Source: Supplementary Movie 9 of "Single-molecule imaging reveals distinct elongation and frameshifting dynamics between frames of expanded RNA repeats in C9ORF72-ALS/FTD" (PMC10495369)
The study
The authors image translation of single reporter mRNAs in live human U-2 OS cells to study how ribosomes translate the expanded GGGGCC repeat linked to ALS/FTD in its different reading frames, and whether ribosome quality control factors affect this.

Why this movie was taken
It tests ZNF598, a ubiquitin ligase that detects collided ribosomes. Cells stably express an AUG-started reporter with SunTag ahead of 70 GGGGCC repeats in the poly-GR frame. Left panel (Ctrl KD): scrambled control siRNA; right panel (ZNF KD): ZNF598 siRNA. Red is reporter RNA, tethered to the cell membrane; green (ST) is SunTag signal from nascent peptide; green on red marks a translating mRNA. Harringtonine was added to block new initiation while ribosomes already elongating can continue. Frames are 10 s apart; the printed clock runs 00:00 to 20:00 (min:s). Imaging began about 1 min after the drug, so clock zero may not be drug addition. TIRF imaging; scale bar 5 µm according to the movie description.

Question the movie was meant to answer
After harringtonine, what happens over time to the green signal on the RNAs, and does it differ between control and ZNF598 knockdown cells?

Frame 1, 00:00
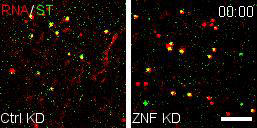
Single reporter mRNAs are held at the plasma membrane of U-2 OS cells, within reach of TIRF, while ribosomes read them. Each ribosome starts at the AUG and makes the SunTag epitopes first. Fluorescent antibody fragments bind these as they emerge, so an mRNA keeps its SunTag signal while tagged chains remain attached to ribosomes crossing the 70 GGGGCC repeats in the poly-GR frame. Harringtonine stops new ribosomes from joining, so the signal should fade as those already loaded finish or are removed. Slow or stalled ribosomes would hold it longer. In other work, ZNF598 ubiquitinates collided ribosomes and marks them for rescue; if it clears ribosomes stuck in the repeat, knockdown should delay the loss.

At clock zero, roughly a minute into the drug, many mRNAs in both cells still carry nascent chains. About ten SunTag-positive RNAs are visible in the control and a similar number in the knockdown, including most of the RNAs in the centre of the close-up. The knockdown cell also has about as many RNAs without SunTag, probably untranslated or already emptied. A few SunTag spots there lack RNA and may be released peptide. One frame cannot distinguish moving ribosomes from stalled ones, and these starting differences say nothing yet about ZNF598.

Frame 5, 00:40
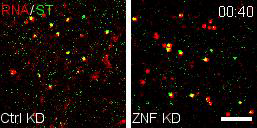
Most of the ribosomes loaded before the drug still hold their nascent chains, so run-off has barely begun. In the control, essentially all ten translating mRNAs keep SunTag signal, although it flickers and is weak on a few. That persistence fits ribosomes still crossing the reporter, some perhaps slowed in the repeat, but 40 s is too short to call them stalled.

The clearest loss is in the ZNF598-knockdown cell: one mRNA on its left side keeps SunTag until 00:20, then has only RNA signal at 00:30 and 00:40. The RNA survives, so its tagged chains were probably released as the last ribosome or few ribosomes finished or came off. Of a neighbouring pair to the right, one RNA leaves view by 00:30, which could be decay or detachment from the membrane. The central cluster remains translating. Two mRNAs cannot establish a knockdown effect, and so far nothing shows slower clearance without ZNF598.

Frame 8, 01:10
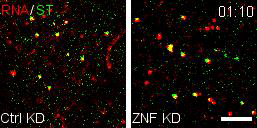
Ribosomes loaded before the drug still hold tagged chains on nearly all the translating mRNAs in both cells, about two minutes into harringtonine. In the knockdown cell, the central cluster, its neighbours and the mRNAs below them all keep SunTag. In the control, all ten keep it, with only frame-to-frame flicker.

This persistence does not yet require stalling. With other SunTag reporters, ribosomes typically read about 2–6 codons per second (PMC13090027), so those that started just before the drug could still be crossing the long tag or the repeat.

Most of the knockdown cell's SunTag-negative RNAs stay negative, as expected if initiation is blocked. The group of four near the top is not uniformly empty: its rightmost member shows clear SunTag at 00:20–00:30 and a weak signal since, so it probably carries a small ribosome load. One SunTag spot to the right of the knockdown's translating mRNAs has stayed almost in place since 00:00 without visible RNA, which argues against freely diffusing peptide. The two conditions remain indistinguishable.

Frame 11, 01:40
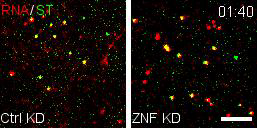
Ribosomes loaded before the drug still hold their tagged chains on most mRNAs, so run-off remains slow in both cells. In the knockdown, the central cluster, its two neighbours and the two translating mRNAs below them keep SunTag throughout. In the control, about nine mRNAs keep it clearly, while one at the upper left starts to weaken from 01:20, flickering at roughly two-thirds of its first-minute SunTag. Its RNA signal does not fall, so a few nascent chains have probably left as some ribosomes finish or come off.

In the knockdown, the member of the right-hand pair that left view at 00:30 returns with SunTag at 01:20 in nearly the same place and stays. Its absence was therefore movement out of the TIRF zone, with ribosomes still attached, not decay.

A control mRNA beside the membrane fold loses most of its RNA label from 01:20 while its SunTag stays bright. Together with the knockdown's RNA-free spot, which has hardly moved since 00:00, this suggests that some apparently free SunTag may sit on mRNAs whose RNA label is too dim to see. No ZNF598 effect is evident yet.

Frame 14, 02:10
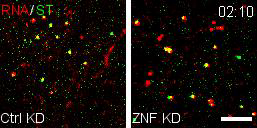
Run-off still proceeds one mRNA at a time, and most mRNAs in both cells keep tagged chains on ribosomes about three minutes into harringtonine.

In the knockdown, the translating mRNA nearest the central cluster loses most of its SunTag by 01:50, leaves only faint RNA at 02:00, and is gone at 02:10. Because both signals fade nearly together, detachment or movement out of the TIRF zone is as likely as peptide release followed by RNA loss. The cluster itself briefly separates into at least two mRNAs, both still translating.

In the control, the lowest translating mRNA dims in SunTag from 01:50 and keeps a weak RNA signal, which fits partial or complete run-off, although its RNA label also weakens. About eight others retain SunTag.

The control's shifting, elongated RNA-channel streak is probably a membrane fold rich in tethering label, not mRNA. RNA-free SunTag spots persist in place in both cells, again arguing against free diffusion. The conditions still do not separate.

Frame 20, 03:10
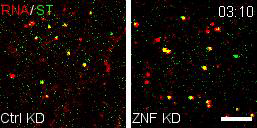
Ribosomes loaded before the drug still carry tagged chains on most translating mRNAs in both cells, about four minutes into harringtonine. The clearest partial run-off is in the control: the upper-left mRNA now averages less than half its starting SunTag while its RNA signal is little changed, so some chains have probably been released while others remain. The leftmost control mRNA, RNA-dominated from the start, keeps a faint SunTag trace through 03:10, so its last chains may not have left. About eight other control mRNAs keep SunTag, including the lowest one, which regains clear signal by 02:50 and so had not finished run-off.

In the knockdown, the mRNA I described as lost beside the central cluster is probably the one that reappears at 02:20, carries SunTag at 02:40–02:50, then merges with the cluster. Its disappearance was therefore likely movement, not release or decay. The rightmost member of the upper RNA group still shows weak, intermittent SunTag, as it has since the start; a small residual ribosome load explains this without new initiation.

Persistence is increasingly compatible with slow elongation or stalling in the repeat, but single losses do not yet separate the conditions.

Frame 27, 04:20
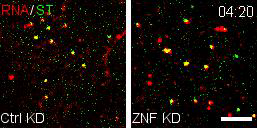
Most translating mRNAs in both cells still hold tagged chains about five minutes into harringtonine. At typical SunTag-reporter speeds of 2–6 codons per second (PMC13090027), ribosomes would probably need about 2–6 minutes to read a long tag plus the repeat, so continued occupancy begins to point toward slowing or stalling, probably in the repeat. The reporter's full length isn't given, so this remains a guess.

In the control, about nine mRNAs keep SunTag. The upper-left one flickers at about half its starting signal, as if some of its ribosomes have left. The leftmost one loses its last faint SunTag from about 04:10 while its RNA stays bright, so its final chains are probably being released now.

In the knockdown, a translating mRNA appears right of the central cluster, faint at 03:30, then bright in both signals through 04:20. It more likely entered the TIRF zone or left the cluster than restarted translation. The upper RNA group draws together, and its rightmost member keeps weak SunTag that has not grown into renewed translation. The conditions still do not separate.

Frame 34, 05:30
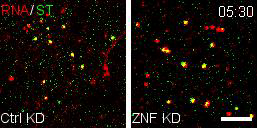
Ribosomes loaded before the drug are still holding tagged chains on most translating mRNAs in both cells, now about six and a half minutes into harringtonine. This strengthens the case for slow or stalled ribosomes, probably in the repeat. About nine control mRNAs keep SunTag, including the lowest one, and the half-emptied upper-left one holds its remaining signal. The leftmost RNA is now close to SunTag-negative, which fits completed run-off.

In the knockdown, the mRNA at the upper left drops to about half its SunTag between 04:40 and 05:30 while its RNA persists; partial run-off or flicker could explain this. A translating mRNA near the bottom nearly disappears between 04:30 and 04:50, then is bright in both signals from 05:10, so it probably moved within the TIRF zone. The two RNAs to its right draw together and show variable SunTag. They have carried weak signal since 00:00, so this is residual occupancy, not new initiation. The upper RNA group spreads into a row with only its rightmost member weakly occupied.

The long-lived RNA-free SunTag spot in the knockdown disappears after 05:00, probably by leaving the membrane zone. Occupancy remains similar in both cells.

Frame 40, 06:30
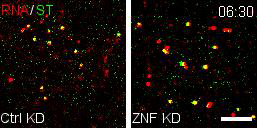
Ribosomes loaded before the drug still hold tagged chains on most translating mRNAs in both cells, about seven and a half minutes into harringtonine, and no mRNA newly finishes run-off. A ribosome moving at typical reporter speeds would probably have finished by now, so a slow or stalled population remains the likeliest explanation.

Two dips prove temporary. The knockdown's upper-left mRNA has its full SunTag again from 05:40, so its fall to half was fluctuation. The control's lowest mRNA loses SunTag for a frame or two around 06:00–06:10 and recovers by 06:20; with initiation blocked, this cannot be departing and returning chains.

In the knockdown, the group just left of the central cluster resolves into two translating mRNAs beside an RNA with little SunTag, so neighbouring transcripts differ in occupancy. The weakly occupied pair near the bottom also keeps flickering SunTag apart from a single dark frame at 06:10. The control mRNA nearest the middle dims a little in both signals, which doesn't identify release. The conditions still do not separate.

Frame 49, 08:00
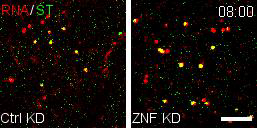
Run-off advances in the control cell, where two mRNAs lose most of their tagged chains about nine minutes into harringtonine. The lowest translating mRNA carries SunTag until 07:10, weakens, and is almost RNA-only from 07:30 to 08:00. The upper-left one, which had held about half its starting SunTag for several minutes, keeps it until about 07:10 and then shows little more than flicker. Both RNAs survive, so release of nascent chains is likelier than decay, whether their ribosomes finished the repeat or were removed from it. This stepwise loss fits ribosomes leaving one after another. About seven control mRNAs still hold clear SunTag, including the one nearest the middle.

In the knockdown, about nine mRNAs keep their chains, with no clear loss. The pair near the bottom separates, and both members show weak SunTag that flickers from one to the other, so both are probably still occupied.

This is a first hint of slower clearance without ZNF598, as expected if it helps remove stuck ribosomes, but two mRNAs are too few to establish it.

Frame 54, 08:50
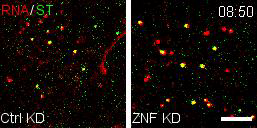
Ribosomes loaded before the drug remain on the same mRNAs in both cells, with no clear new run-off almost ten minutes into harringtonine. About seven control mRNAs and at least nine knockdown mRNAs keep SunTag, which continues to favour slow or stalled ribosomes, probably in the repeat.

Two mRNAs dim, but not beyond flicker. In the control, the uppermost translating mRNA loses about a third of its SunTag from 08:20; in the knockdown, one of the two adjoining translating mRNAs left of centre weakens at 08:40, and the pair overlaps. Another control mRNA in the upper group has faded slowly to about half its early SunTag while its RNA signal held, which fits gradual run-off better.

The control's lowest mRNA shows weak SunTag again from about 08:20, so a small ribosome load may remain on it. This weakens the hint of faster control clearance.

A SunTag-negative RNA in the knockdown appears beside the central translating mRNAs; its signal stays separate from theirs in most frames, so it probably drifted into view already untranslated.

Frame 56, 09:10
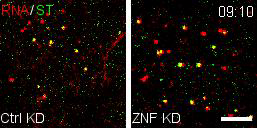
Ribosomes loaded before the drug stay on their mRNAs in both cells about ten minutes into harringtonine, and no transcript clearly finishes run-off. About seven control mRNAs and at least nine knockdown mRNAs still carry tagged chains, including the two central ones in the knockdown. This continues to fit ribosomes slowed or held in the repeat.

The dimming I described at 08:50 was mostly fluctuation: the control's uppermost translating mRNA is brighter again at 09:00 and 09:10, and both members of the adjoining knockdown pair carry SunTag at 09:10. The control's lowest mRNA keeps only weak SunTag, so its run-off remains incomplete, while the leftmost emptied one stays negative.

In the knockdown, one of the weakly translating pair near the bottom falls to less than half its SunTag from 09:00 while its RNA stays bright, possibly as chains leave, but two frames are too few to tell. The rightmost RNA of the upper group still shows faint SunTag, the same low occupancy it has carried from the start, not evidence of new initiation. The conditions still do not separate.

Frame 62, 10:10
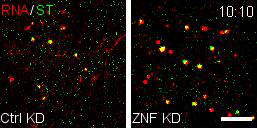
Ribosomes loaded before the drug remain on most of the same mRNAs about eleven minutes into harringtonine. In the knockdown cell, about nine mRNAs keep their tagged chains throughout, including the two central ones. The adjoining pair left of centre draws into one bright translating spot from 09:30, so neither can be scored separately. Chains held this long favour ribosomes stalled or moving very slowly, probably in the repeat.

The likeliest loss of chains is also in the knockdown: near the bottom, the mRNA that had weakened at 09:00 stays at a low signal through 10:10 without recovery. In contrast, the rightmost RNA of the upper group brightens in SunTag from 09:10 and reaches more than twice its earlier signal by 09:50, with unchanged RNA signal. Movement in the TIRF field should brighten both, so incomplete initiation block or overlap with another SunTag source is likelier.

In the control, the slowly fading upper mRNA disappears in both signals from 09:20 and does not return by 10:10. It may have left the membrane or decayed, so this is not clean run-off. The lowest keeps weak SunTag and is clearer at 10:10. Losses remain rare and don't yet reveal a ZNF598 effect.

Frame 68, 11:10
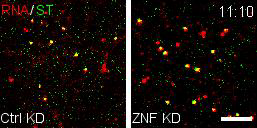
Ribosomes loaded before the drug still hold tagged chains on nearly all the same mRNAs about twelve minutes into harringtonine, and no transcript clearly completes run-off in either cell. In the knockdown, the spot left of centre separates by 11:00 into two mRNAs, both with SunTag, so each kept its chains through the overlap. The two central mRNAs also remain occupied; the left one looks weaker in SunTag at 11:10, but in that frame only. Near the bottom, the mRNA I scored as a likely loss stays almost RNA-only. The rightmost RNA of the upper group keeps its brighter SunTag and pulls clear of its neighbour, so the signal belongs to that RNA or to something moving with it.

In the control, the uppermost translating mRNA regains SunTag at 11:00–11:10, so its dimming was probably fluctuation. The lowest mRNA also shows clearer SunTag, so some ribosomes remain on it. The SunTag spot near the membrane fold, present since 00:00, dims around 09:50–10:10 and is clear again from 10:30, probably after a brief shift within the TIRF zone.

Long occupancy in both cells fits ribosomes held in the repeat even with ZNF598 present; a knockdown effect remains unresolved.

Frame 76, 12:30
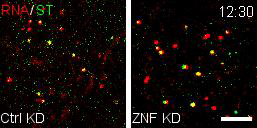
Ribosomes loaded before the drug still hold tagged chains on most of the same mRNAs, with no completed new run-off established more than thirteen minutes into harringtonine. In the knockdown, both central mRNAs stay occupied as they drift slightly apart; the left one's weak SunTag at 11:10 was only flicker. At 12:30 its SunTag sits beside the RNA, but another spot shifts the same way, so channel offset is likelier than peptide leaving.

The knockdown's upper-left mRNA keeps most of its SunTag throughout. Another upper mRNA is faint in both signals at 12:20–12:30, which favours movement away from the membrane. Near the bottom, the likely emptied mRNA remains RNA-only and its partner is now nearly so, supporting slow chain release from this pair.

In the control, one upper mRNA is mostly RNA-only again while its neighbour regains SunTag by 11:50, so crossing or flicker could explain both. Several others stay occupied, including the two lowest, though weakly. Prolonged occupancy continues to favour stalled or very slow ribosomes in both cells, without a clear ZNF598 effect.

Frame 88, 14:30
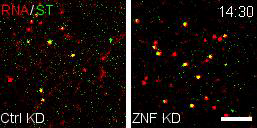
Tagged chains leave at least one control mRNA over this interval, about fifteen and a half minutes into harringtonine. The one nearest the middle carries SunTag through 13:10, then shows only RNA from 13:20 to 14:30. The whole signal goes within one 10-s interval while the RNA survives, so its last ribosome or few ribosomes probably finished or were removed together. One of the upper control mRNAs also turns RNA-dominated from 13:50, but this group has reversed before. About six control mRNAs keep SunTag, including the two lowest.

In the knockdown, about ten mRNAs hold their chains, including the two central ones and the upper-left one. The upper mRNA that had faded brightens in both signals, supporting movement within the TIRF zone. Three neighbouring RNAs stay SunTag-negative, as expected with initiation blocked.

Control losses now slightly outnumber knockdown losses, which would fit ZNF598 helping clear stalled ribosomes, but the counts are small and the control's signals are weaker.

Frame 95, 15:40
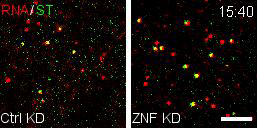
Ribosomes release or lose their last tagged chains from one knockdown mRNA about sixteen minutes into harringtonine. The leftmost of the mRNAs near the bottom carries clear SunTag through 15:00, then shows only RNA from 15:10 through 15:40. The transcript stays at the membrane, so its chains were probably freed as the last ribosomes finished or came off, not lost through RNA decay. The drop is complete within 10 s, which suggests that few ribosomes remained. It also suggests that ribosomes held this long can still leave with ZNF598 depleted, whether by slow completion, residual ZNF598 or another rescue route.

About nine knockdown mRNAs keep SunTag, including both central ones and the adjoining pair. In the control, about six stay occupied, though the lowest is weak, and the mRNA that emptied near the middle remains RNA-only, supporting release there. The SunTag spot by the control's membrane fold disappears after 15:00 as the fold itself fades, so it probably left the TIRF zone.

This knockdown loss weakens the hint of faster control clearance that I drew at 14:30.

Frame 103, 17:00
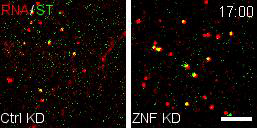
Ribosomes on a second knockdown mRNA probably lose their last tagged chains about seventeen to eighteen minutes into harringtonine. The upper-left transcript carries SunTag through 15:50. At 16:00 its SunTag brightens and stretches to one side, roughly half a micrometre off the RNA, and from 16:10 to 17:00 only RNA remains. This may be the chains coming away, although a passing peptide or movement between the two channels could look similar. Its RNA persists, so release is likelier than decay. The mRNA that emptied near the bottom stays RNA-only, supporting release there.

About eight knockdown mRNAs keep SunTag, including both central ones. The translating mRNA to their upper right vanishes in both signals by 16:10 and returns with both by 16:50; it probably left the TIRF zone briefly with its ribosomes still attached.

In the control, about five mRNAs remain occupied, some weakly, and the lowest shows SunTag at 16:30 but mostly RNA at 17:00, as in its earlier flicker. Ribosomes thus leave slowly and one mRNA at a time in both cells, and these few losses still don't show slower clearance without ZNF598.

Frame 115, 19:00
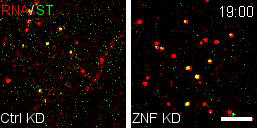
Ribosomes loaded before the drug still hold tagged chains on about six control and eight knockdown mRNAs about twenty minutes into harringtonine, and no new run-off is established. Such long retention is far beyond the minutes expected for normal elongation, so ribosomes stalled or barely moving, probably in the repeat, remain the best explanation in both cells.

In the knockdown, both central mRNAs and the one to their upper right keep SunTag throughout. The adjoining pair left of centre weakens at 19:00, but both were occupied at 18:40, so release is unproven. The upper-left mRNA stays RNA-only, strengthening the case that its last chains left around 16:00; the emptied one near the bottom also shows no recovery.

In the control, the emptied mRNA near the middle stays RNA-only. The lowest one again shows weak SunTag, so its earlier dimming was not completed run-off. The slightly higher knockdown count is too small a difference, from one cell each, to show that ZNF598 speeds clearance.

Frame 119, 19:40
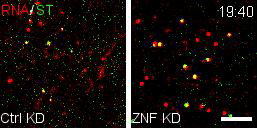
Ribosomes loaded before the drug keep their tagged chains on the same mRNAs, and no run-off occurs in these 40 s, almost twenty-one minutes into harringtonine. In the knockdown, about eight mRNAs stay occupied. Both members of the adjoining pair left of centre show clear SunTag by 19:40, so their weakness at 19:00 was fluctuation. The SunTag-negative RNA just below that pair vanishes by 19:30; leaving the TIRF zone, detachment or decay could explain this, but with no chains on it, it says nothing about stalling.

In the control, five or six mRNAs keep SunTag. One in the upper middle flickers and is faint in both signals at 19:40, which does not identify release.

Across the movie, only a few mRNAs in each cell convincingly emptied. Most likely, ribosomes held in the repeat leave rarely even with ZNF598 present, and this pair of cells shows no clear delay when it is depleted.

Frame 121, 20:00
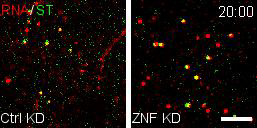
Ribosomes loaded before the drug still hold tagged chains on the same mRNAs as the movie ends, about twenty-one minutes into harringtonine, and none completes run-off in these last 20 s. In the knockdown, about eight mRNAs stay occupied, including both central ones, the adjoining pair and the bright one near the bottom. In the control, about six keep SunTag. The upper-middle mRNA that was faint at 19:40 shows both signals again, so that was flicker. The leftmost control RNA, emptied early, stays negative, as expected if initiation remains blocked. A SunTag-negative RNA right of the knockdown's central pair is clear only at 19:50, probably passing through the TIRF zone.

Retention this long is best explained by ribosomes stalled or nearly stopped, probably in the repeat, although the movie cannot locate them. Rare, scattered losses in both cells give no clear evidence that ZNF598 depletion slows clearance. One cell per condition cannot exclude a modest effect, and the knockdown's efficiency isn't shown.

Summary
Single reporter mRNAs held at the membrane are read by ribosomes that make SunTag before entering the 70-repeat poly-GR sequence, so SunTag on an mRNA reports nascent chains still attached. With harringtonine blocking initiation, this signal should vanish as loaded ribosomes finish or are removed.

At 00:00 about ten control and eleven knockdown mRNAs carry clear SunTag, with a few weaker. Loss is slow and occurs one mRNA at a time. In the control, the leftmost mRNA, weak from the start, loses its last trace from about 04:10; the upper-left one falls to half by about 03:00 and to little more than flicker after 07:10; one in the upper group fades and vanishes in both signals at 09:20; and the one nearest the middle empties in a single step at 13:20. In the knockdown, one mRNA empties by 00:30, a weakly occupied one near the bottom fades from 09:00, and two empty abruptly at 15:10 and 16:10. The RNA persists in most of these, favouring chain release over decay.

At 20:00 about six control and eight knockdown mRNAs remain occupied. Retention far beyond typical elongation times, at 2–6 codons per second (PMC13090027), suggests ribosomes stalled or barely moving, probably in the repeat. The study's companion run-off movie supports this: the poly-GA reporter is almost cleared by about 06:00 and poly-GP by about 16:00, while poly-GR stays occupied. Several apparent losses here reversed and were flicker or movement.

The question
The movie answers partly. It clearly shows that SunTag persists on many RNAs in both cells (compare 00:00, 08:50 and 20:00), with occasional losses leaving RNA-only spots (the control mRNA near the middle, 13:10 versus 13:20; the knockdown's upper-left mRNA, 15:50 versus 16:10).

The difference leans toward slower clearance without ZNF598, which is how the study's movie description reads it. Roughly six of ten control and eight of eleven knockdown mRNAs are occupied at the end, allowing for movement in and out of view. The summed SunTag in spots is about 0.8 of its start in the control at ten minutes and still about 1.0 in the knockdown, ending near 0.5–0.6 and 0.7. This pair alone cannot establish it: there is one cell per condition, control signals are weaker, many bright spots in both cells are saturated in the display, bleaching is uncorrected, and neither knockdown efficiency nor a repeat-free run-off control is shown.

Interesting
1. Neighbouring mRNAs differ: some empty while others stay occupied throughout (fairly sure). The clearest losses complete within 10 s, while the control's upper-left mRNA empties in stages. A last ribosome leaving, or several removed together, could explain the abrupt ones. Counting ribosomes from calibrated, unsaturated SunTag intensity on many mRNAs would separate these.

2. One RNA in the knockdown's upper group carries weak SunTag from 00:00, then more than doubles it between 09:10 and 09:50 with unchanged RNA signal and keeps it to 20:00 (moderate confidence, because these RNAs mix and move). It could be initiation escaping harringtonine or overlap with another SunTag source. Faster tracking, a higher dose and puromycin, which releases chains, would help separate these.

3. Some SunTag spots stay nearly in place with little or no visible RNA, including one in the knockdown until about 05:00 and one beside the control's membrane fold until 15:00 (fairly sure they are not freely diffusing). The control one starts with clear RNA signal, so a dim RNA label is a likely explanation there; immobilised or aggregated peptide is the alternative. Poly-GR antibody staining and a second RNA probe would distinguish them, and a repeat-free reporter would show whether the repeat matters.

